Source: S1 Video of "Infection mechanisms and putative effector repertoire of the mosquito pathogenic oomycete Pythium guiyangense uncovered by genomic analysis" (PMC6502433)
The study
The authors expose mosquitoes to Pythium guiyangense, an oomycete studied as a mosquito control agent, follow infection by microscopy, and sequence the oomycete's genome and transcriptome to look for genes involved in infection.

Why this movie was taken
It is part of the basic description of infection. It shows mosquito larval material 3–4 days after inoculation. The text cites it for Culex pipiens pallens, though the caption does not name the species. In the mycelia assay, early second-instar larvae were kept in water with agar plugs of mycelia; that this larva came from that assay is likely but not stated. It appears to be a single-panel transmitted-light view without fluorescent markers. The frames show no labels, clock or scale bar; frame interval, playback speed and magnification are not given. The first and last frames show mostly bright, speckled background, with dark out-of-focus material at an edge.

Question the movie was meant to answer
What do the outside and the behaviour of a larva look like 3–4 days after inoculation?

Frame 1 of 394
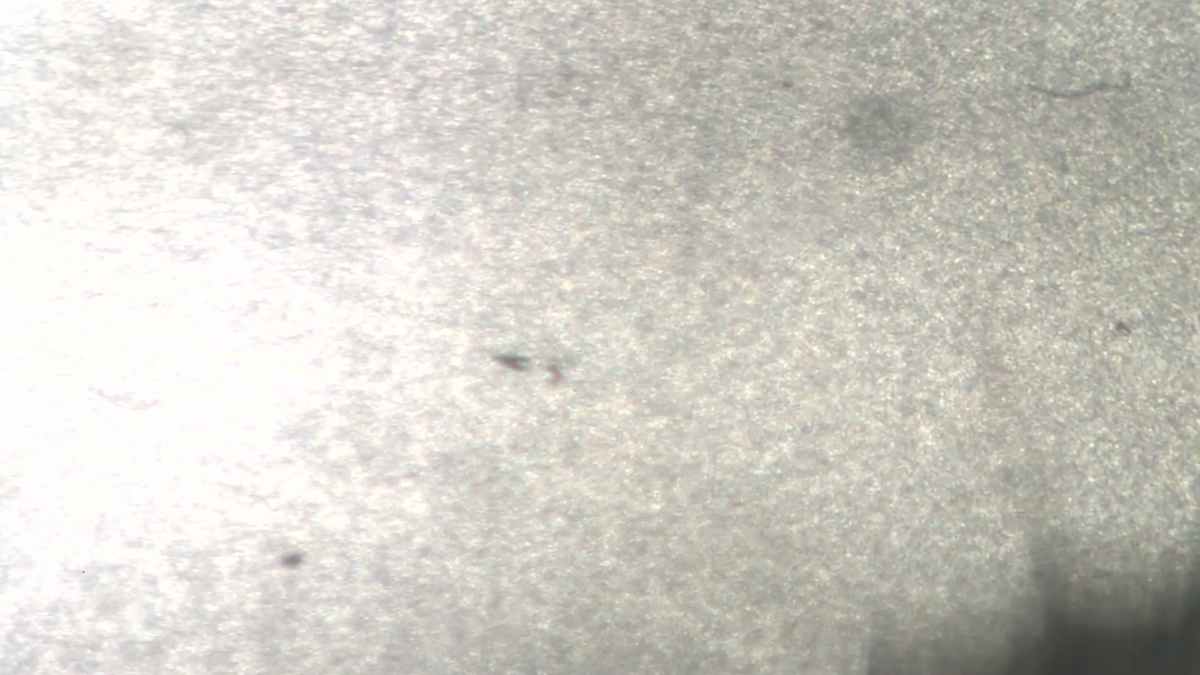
The system is a mosquito larva and the oomycete *Pythium guiyangense*, meeting in water. A healthy larva is an active, air-breathing filter feeder: its mouth brushes sweep particles into the gut, and its segmental muscles bend the body to swim and to bring the respiratory siphon to the surface. A chitin-and-protein cuticle is its main outer barrier, backed by haemocytes and melanin deposition. *P. guiyangense* is a filamentous, fungus-like organism unrelated to true fungi. Insect-infecting oomycetes are known from other work to attach to or be swallowed by larvae, then breach cuticle or gut lining with growing hyphae and secreted enzymes, and feed on host tissue.

The movie examines the outcome 3–4 days after inoculation: whether the larva still moves, and whether hyphae or darkened, melanised cuticle show on its surface.

The state of the infection cannot be read yet. No head, segments, siphon or hyphal mat can be recognised; the field is mostly speckled background, and the dark mass at one edge is too defocused to identify, though it could be part of a larva. The small dark specks and the thin curved thread are probably debris, and nothing marks the thread as a hypha. A single frame also says nothing about movement.

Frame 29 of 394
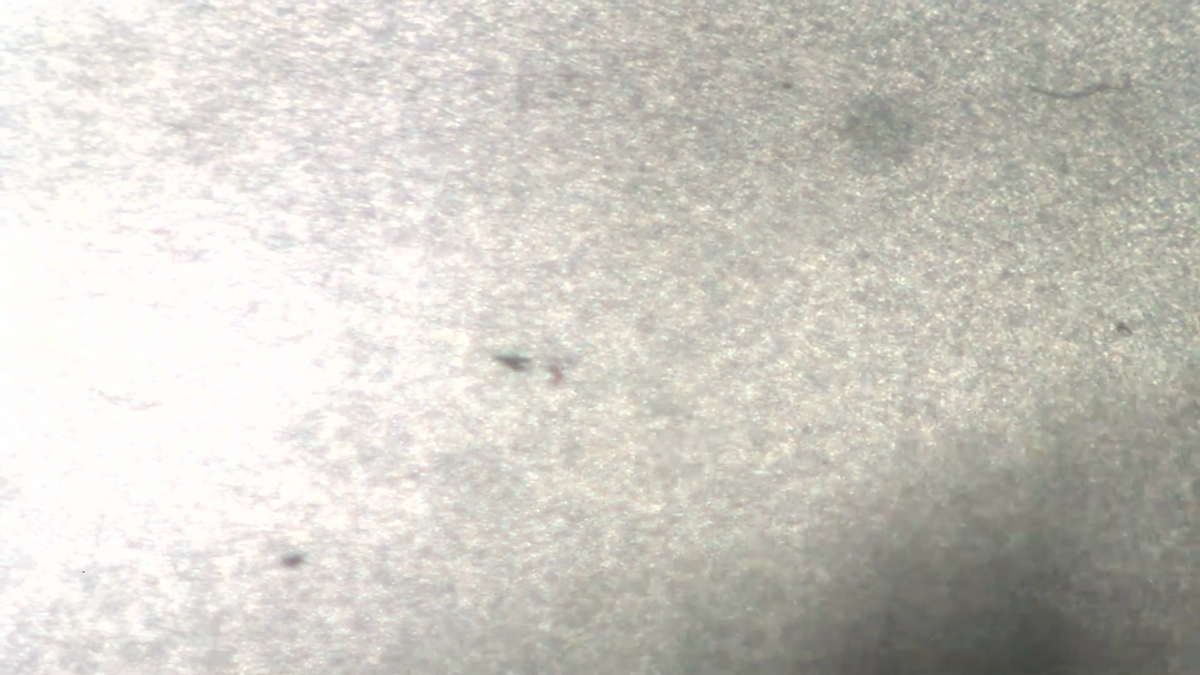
The larva now shows its armour and internal layout, but no clear swimming stroke. It comes sharply into view with its cuticle drawn out into rounded bumps that carry stiff, tapering bristles. These are setae, not hyphae: they arise in fans from fixed sockets, whereas hyphae would probably be finer, branching and scattered over the surface. The dark band along the body is probably the gut and its contents, flanked by paler, mottled tissue that could be fat body or degrading tissue. No hyphal mat or distinct melanised spot stands out.

While in focus, the body and the small oval particles around it barely move, so the larva is quiet for that short spell. Larva and particles then vanish together, so the slide or stage probably moved, and this is not evidence of escape. The particles are unidentified and could be food, protists or spores. The curved thread and several specks stay fixed throughout, so they are probably dirt in the optics.

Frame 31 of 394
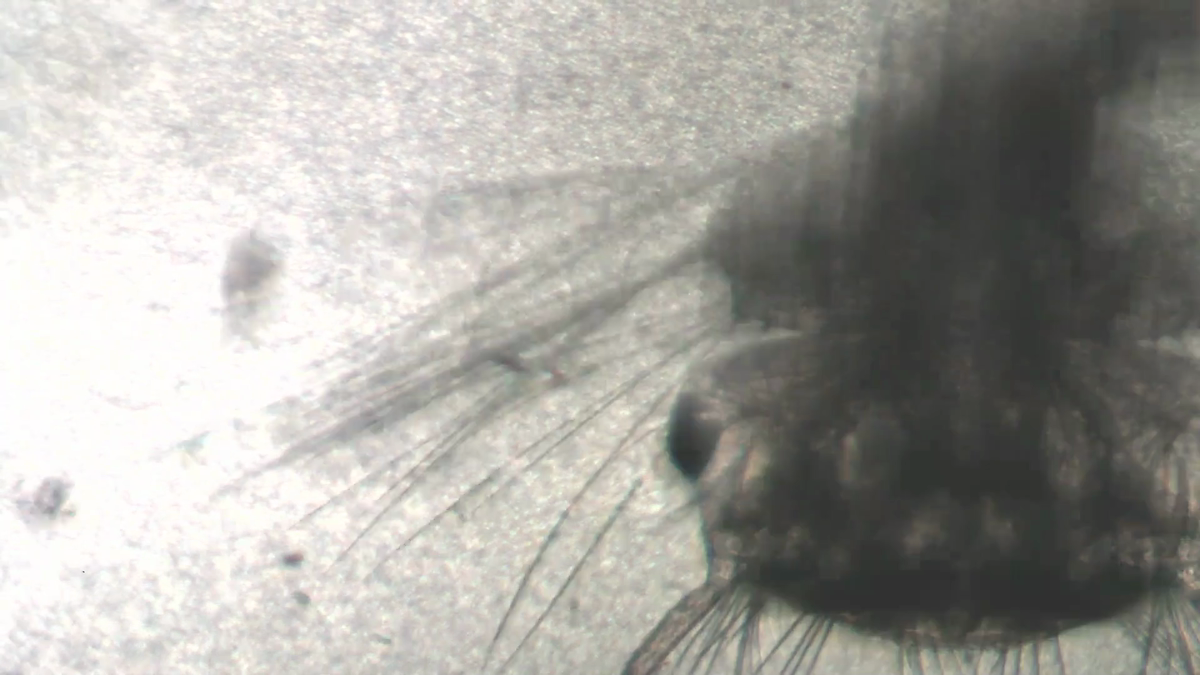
The larva now presents its feeding and sensory end: a broad head capsule with a dark pigmented eye on its side, a stout antenna at the front corner, and fans of bristles along the front margin that are probably the mouth brushes. Behind the head, the thorax carries long, sweeping setae. These arise in tufts from the body wall, so they again read as normal bristles rather than emerging hyphae.

In life the brushes beat to draw food, and possibly oomycete propagules, toward the mouth. They are sharp in only one frame, so beating cannot be judged. The dark front of the head is probably sclerotised cuticle and mouthparts, though melanin from an immune response cannot be excluded.

The head arrives within two frames, streaked along its path, and a nearby particle is smeared in the same direction. That favours a moving slide, but swimming is not ruled out. No hyphal mat is visible.

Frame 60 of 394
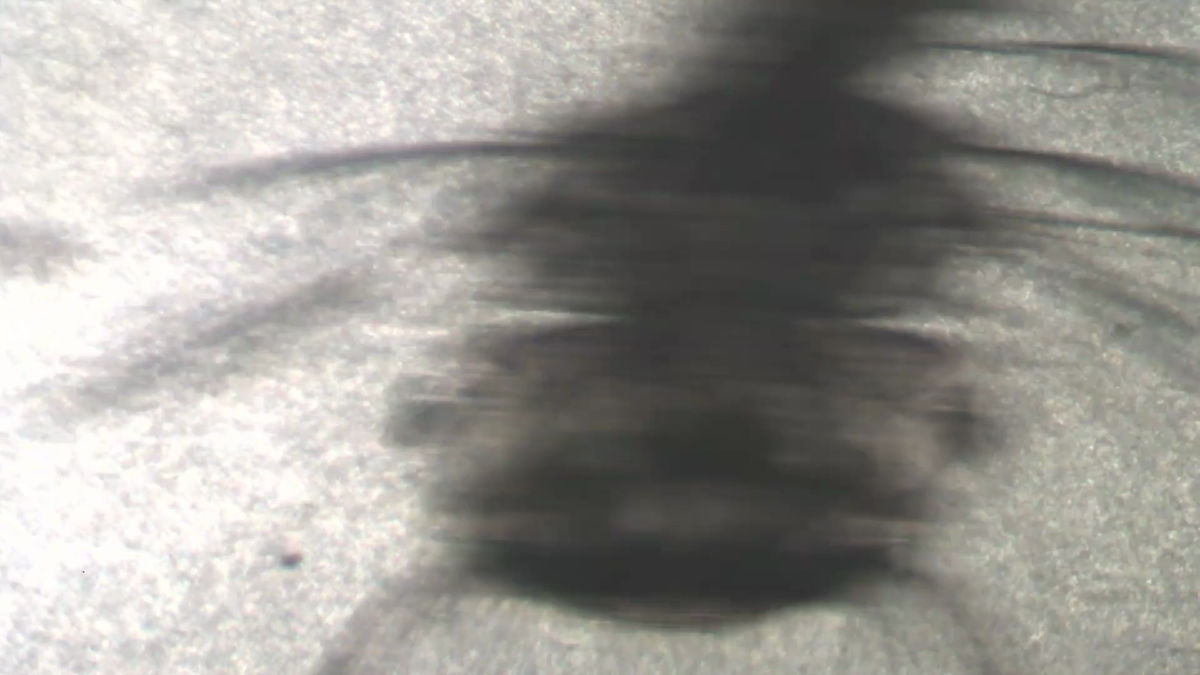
The larva holds its head and front end still, so it is resting or immobilised, and it is not visibly feeding. Once in focus, its head, thoracic setae and probable mouth brushes keep one pose from about frame 36 to 45, apart from a small drift they share. A feeding larva would normally sweep its brushes repeatedly, so this stillness suggests a pause in feeding, but it cannot tell rest from paralysis or pressure from the mount. Healthy culicid larvae also lie motionless for a time in other work, and that is scored as normal resting (PMC8942835). Pale patches along the head's midline vary too faintly to count as swallowing.

The sideways displacement that follows is not swimming. The nearby particle and the setae shift together by almost the same distance and the body does not bend, so the slide is being moved, first one way and then back, which probably also explains the head's earlier arrival.

Dark strands fan across the rear of the head capsule, roughly alike on both sides. That symmetry fits muscles anchored to the cuticle, but internal hyphae cannot be excluded. The exposed cuticle and setae carry no obvious hyphal mat, so any infection here may be mainly internal.

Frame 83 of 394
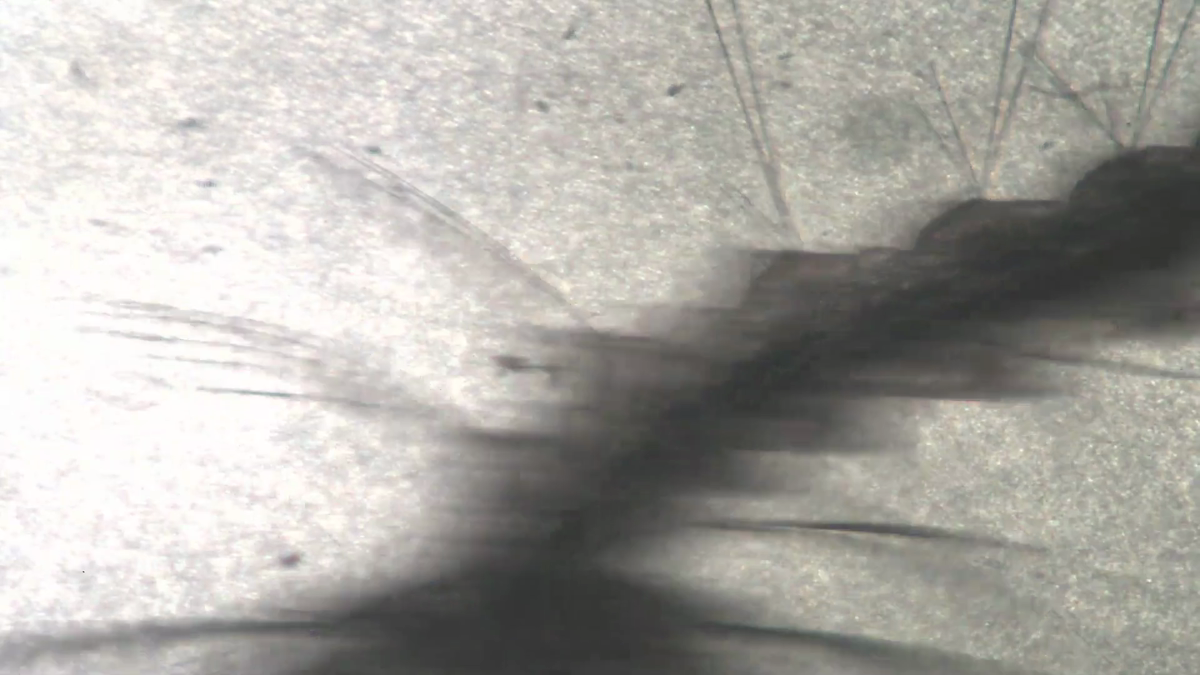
The larva keeps exactly the posture it had when these parts were last in view, with the abdomen set at an angle to the thorax, and makes no swimming bend. Its whole head is sharp at about frames 62–66, with a pigmented eye and antenna on each side, and eye, antenna, front bristles and thorax keep the spacing they had at frame 45. When the abdomen returns at about frames 78–81, its setal tufts and body wall match those of frame 12 almost perfectly. The larva has therefore been carried about without bending, and the streaks that also smear a nearby particle come from the slide. Rest, paralysis and death would all look like this.

A dark cord runs unbroken from the thorax down the abdomen, strengthening its identification as the gut. It is probably packed with food, though melanin or hyphae inside could also darken it. No wave of peristalsis can be made out in this short view.

Around the gut, pale tissue crossed by fine lines fills an angular, scalloped body wall. The lines could be muscle, tracheae, fat-body borders or internal hyphae. Outside, the bristles still arise from discrete tufts, and no hyphal mat covers the cuticle.

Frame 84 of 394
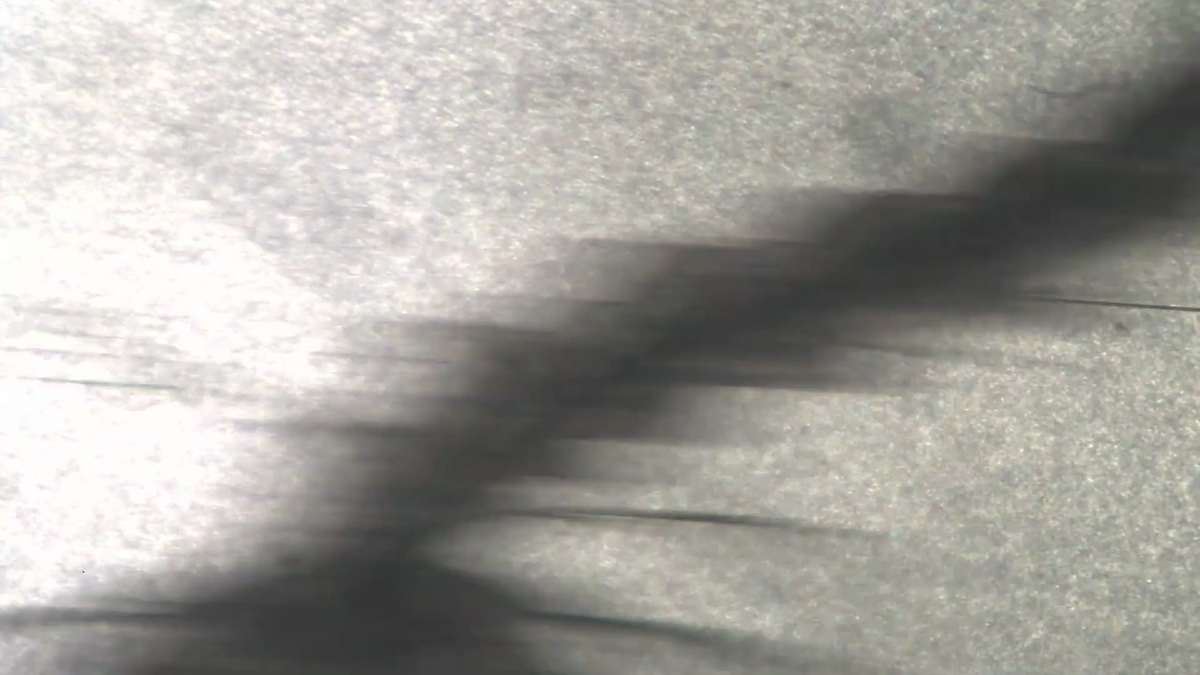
The larva makes no visible movement of its own in this single-frame step; it is carried along passively. The thorax, abdomen and setae on both sides of the body all shift by nearly the same distance in the same direction, and the angle between thorax and abdomen does not change. A swimming larva would throw its abdomen sideways by contracting the muscles of one flank, so its segments would move by different amounts. This uniform shift supports the earlier reading that the slide is being moved.

It fits a limp or inactive animal but cannot separate death from paralysis or rest, since one frame of drift would not reveal weak twitches, gut peristalsis or heartbeat. The upright abdominal setae have not been shed: motion blur erases bristles lying across the direction of travel and spares those along it. The parallel streaks at the body edge are likewise smeared cuticle and setae, not evidence of emerging hyphae.

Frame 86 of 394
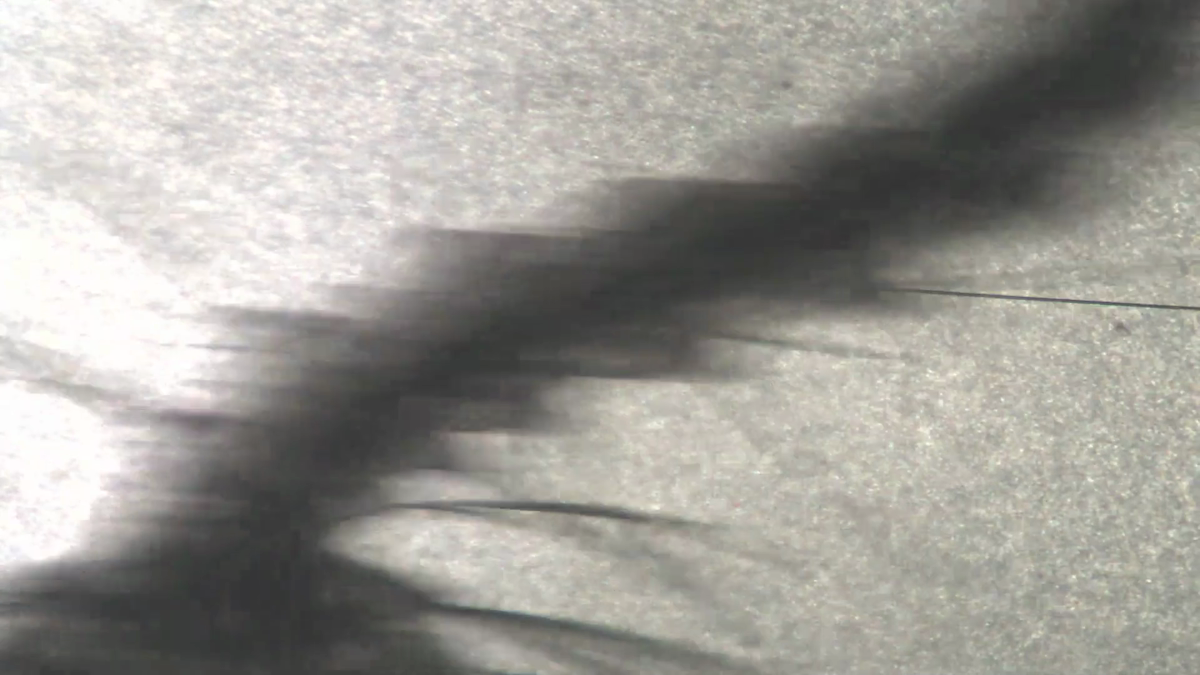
The larva still makes no recognisable movement of its own. Thorax, abdomen and setae travel the same way, and the abdomen keeps almost the same angle to the thorax. The displacement comes entirely in the last step; the image before it is a repeat, so the apparent pause is not a resting phase between strokes.

The mid-abdomen seems to travel somewhat farther than its junction with the thorax. A weak flexion by surviving segmental muscle could do this, but changing motion blur makes distances uncertain, and no bend runs along the body as it would in swimming. Passive transport of an inactive larva remains the best explanation.

The long lateral setae stay anchored and keep their gentle curve, so the cuticle holding their sockets appears intact there. The body is too smeared to judge gut movement, melanisation or fine hyphae, so this interval adds nothing about how far infection has progressed.

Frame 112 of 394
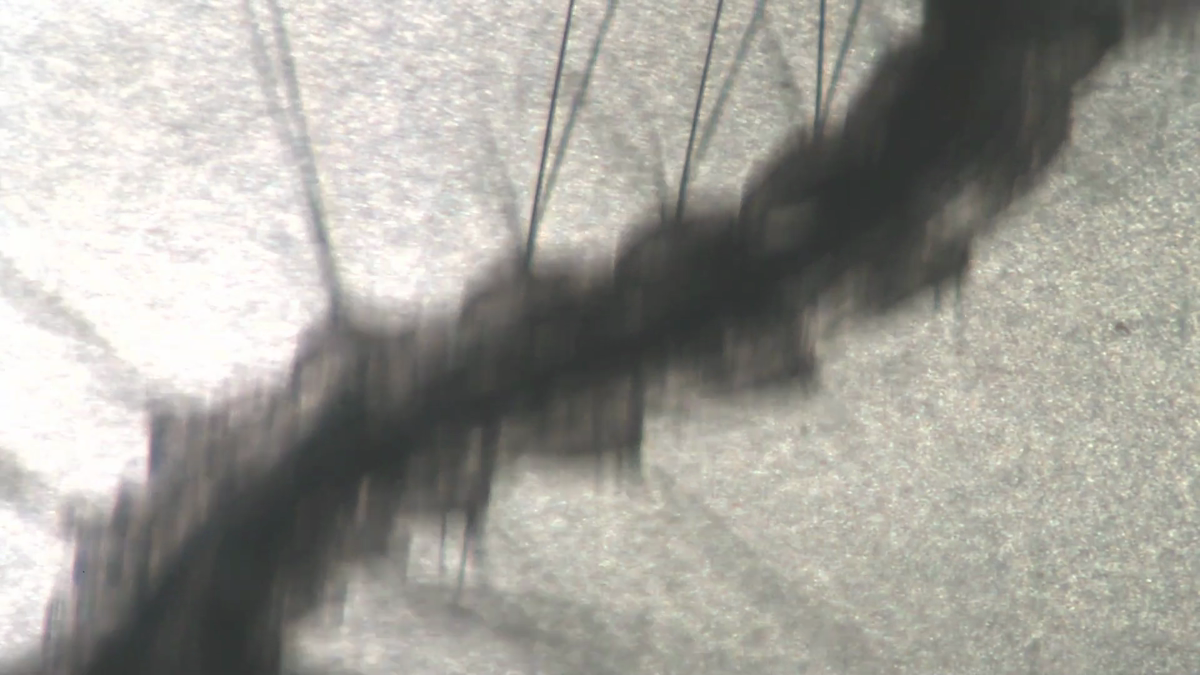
The larva keeps its body still through its longest sharp view so far, but a small movement inside it hints that it is alive. From about frame 90 to 103 the abdomen keeps one curve and the body wall and setal sockets hold their places. Beside the gut, however, tissue in two separate parts of the abdomen shifts by a small amount, then back, while the cuticle next to it does not. The cycle takes roughly 14 frames, as one heartbeat or gut contraction might, but a single cycle is too little to prove a rhythm.

The body holds the same curve as before the slide moved, so the possible weak flexion noted earlier gains no support. The shift that follows carries successive setal tufts by similar amounts without bending the body, again probably moving the slide.

The posterior segments show parallel lengthwise streaks, probably longitudinal muscle, whereas the tissue nearer the thorax is mottled. This could mean muscle or fat body is breaking down there, but regional anatomy or focus could also explain it. Small clear bulges along the scalloped wall are probably cuticle folds. The setae remain rooted in their sockets, and no hyphal mat emerges, leaving internal hyphae possible but unconfirmed.

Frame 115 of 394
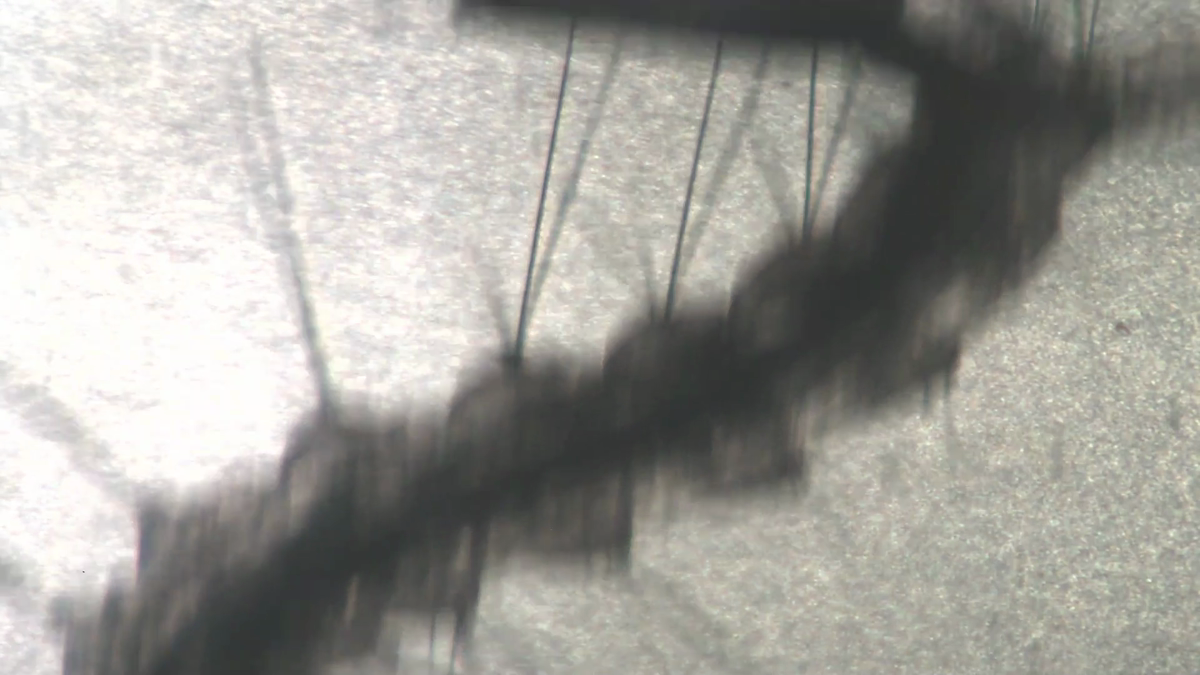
The larva's breathing end is probably coming into view. A dark, straight-edged bar joins the tip of the abdomen at a sharp angle and lies forward over the body, as expected of the respiratory siphon. This stiff cuticular tube carries air from the surface to the tracheal trunks. A long, narrow siphon would suit *Culex*, though the bar is cut off by the frame edge. The faint strip on the other side of the joint could be the anal segment or its bristles, but is too blurred to identify. The bar's darkness is probably sclerotised cuticle rather than melanin.

The larva still makes no movement of its own. Successive setal bases and the body wall shift by similar amounts without a bend, so passive transport remains likely; the brief near-pause midway is not a contraction cycle. Vertical streaks here follow the motion, so they cannot be read as muscle or hyphae, and no hyphal mat is evident.

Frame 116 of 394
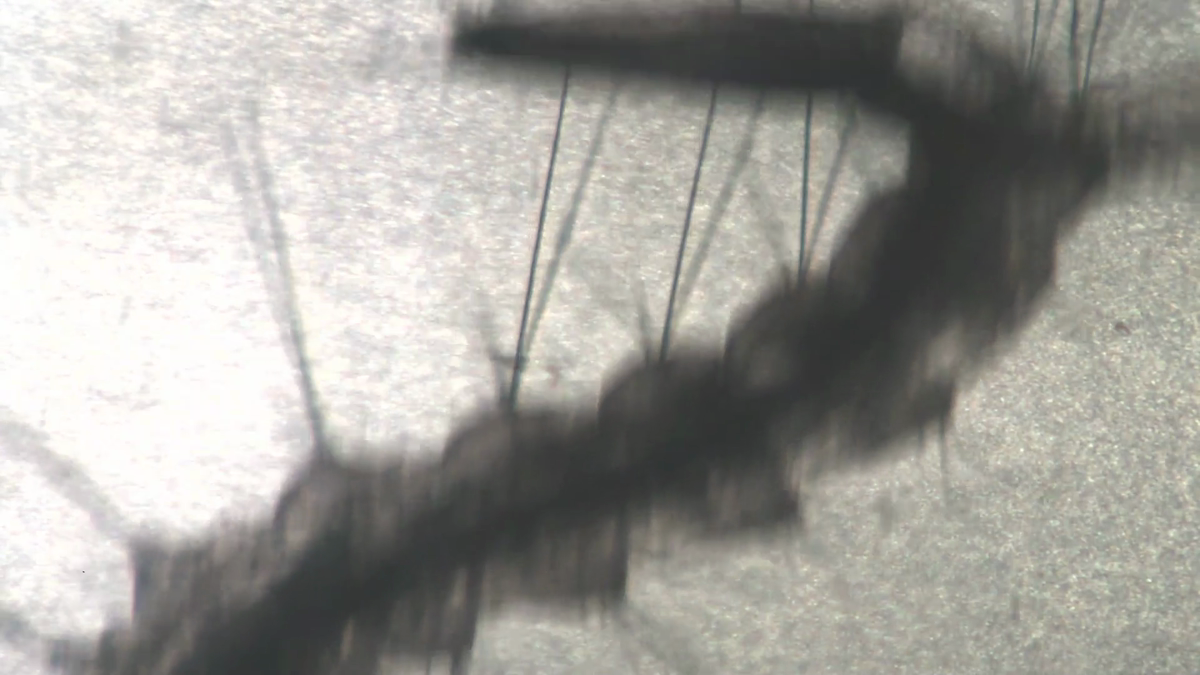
The larva's breathing tube can now be followed from base to tip, which strengthens its identification as the siphon. The tube narrows steadily from its junction with the last abdominal segments to a slender free end, and its length is roughly four times its basal width. That moderately slim shape is compatible with *Culex* but does not prove the species. In a living larva the valves at the tip open at the water surface and air passes into the tracheal trunks; here the tip is too blurred to show whether they are open, clogged or overgrown.

The larva still adds no movement of its own. The siphon, successive setal bases and body wall all shift by nearly the same distance, and the siphon keeps its angle to the abdomen, so passive transport remains the best reading. The long setae that pass across the siphon are rooted in the abdominal segments, so they are not hyphae growing from it.

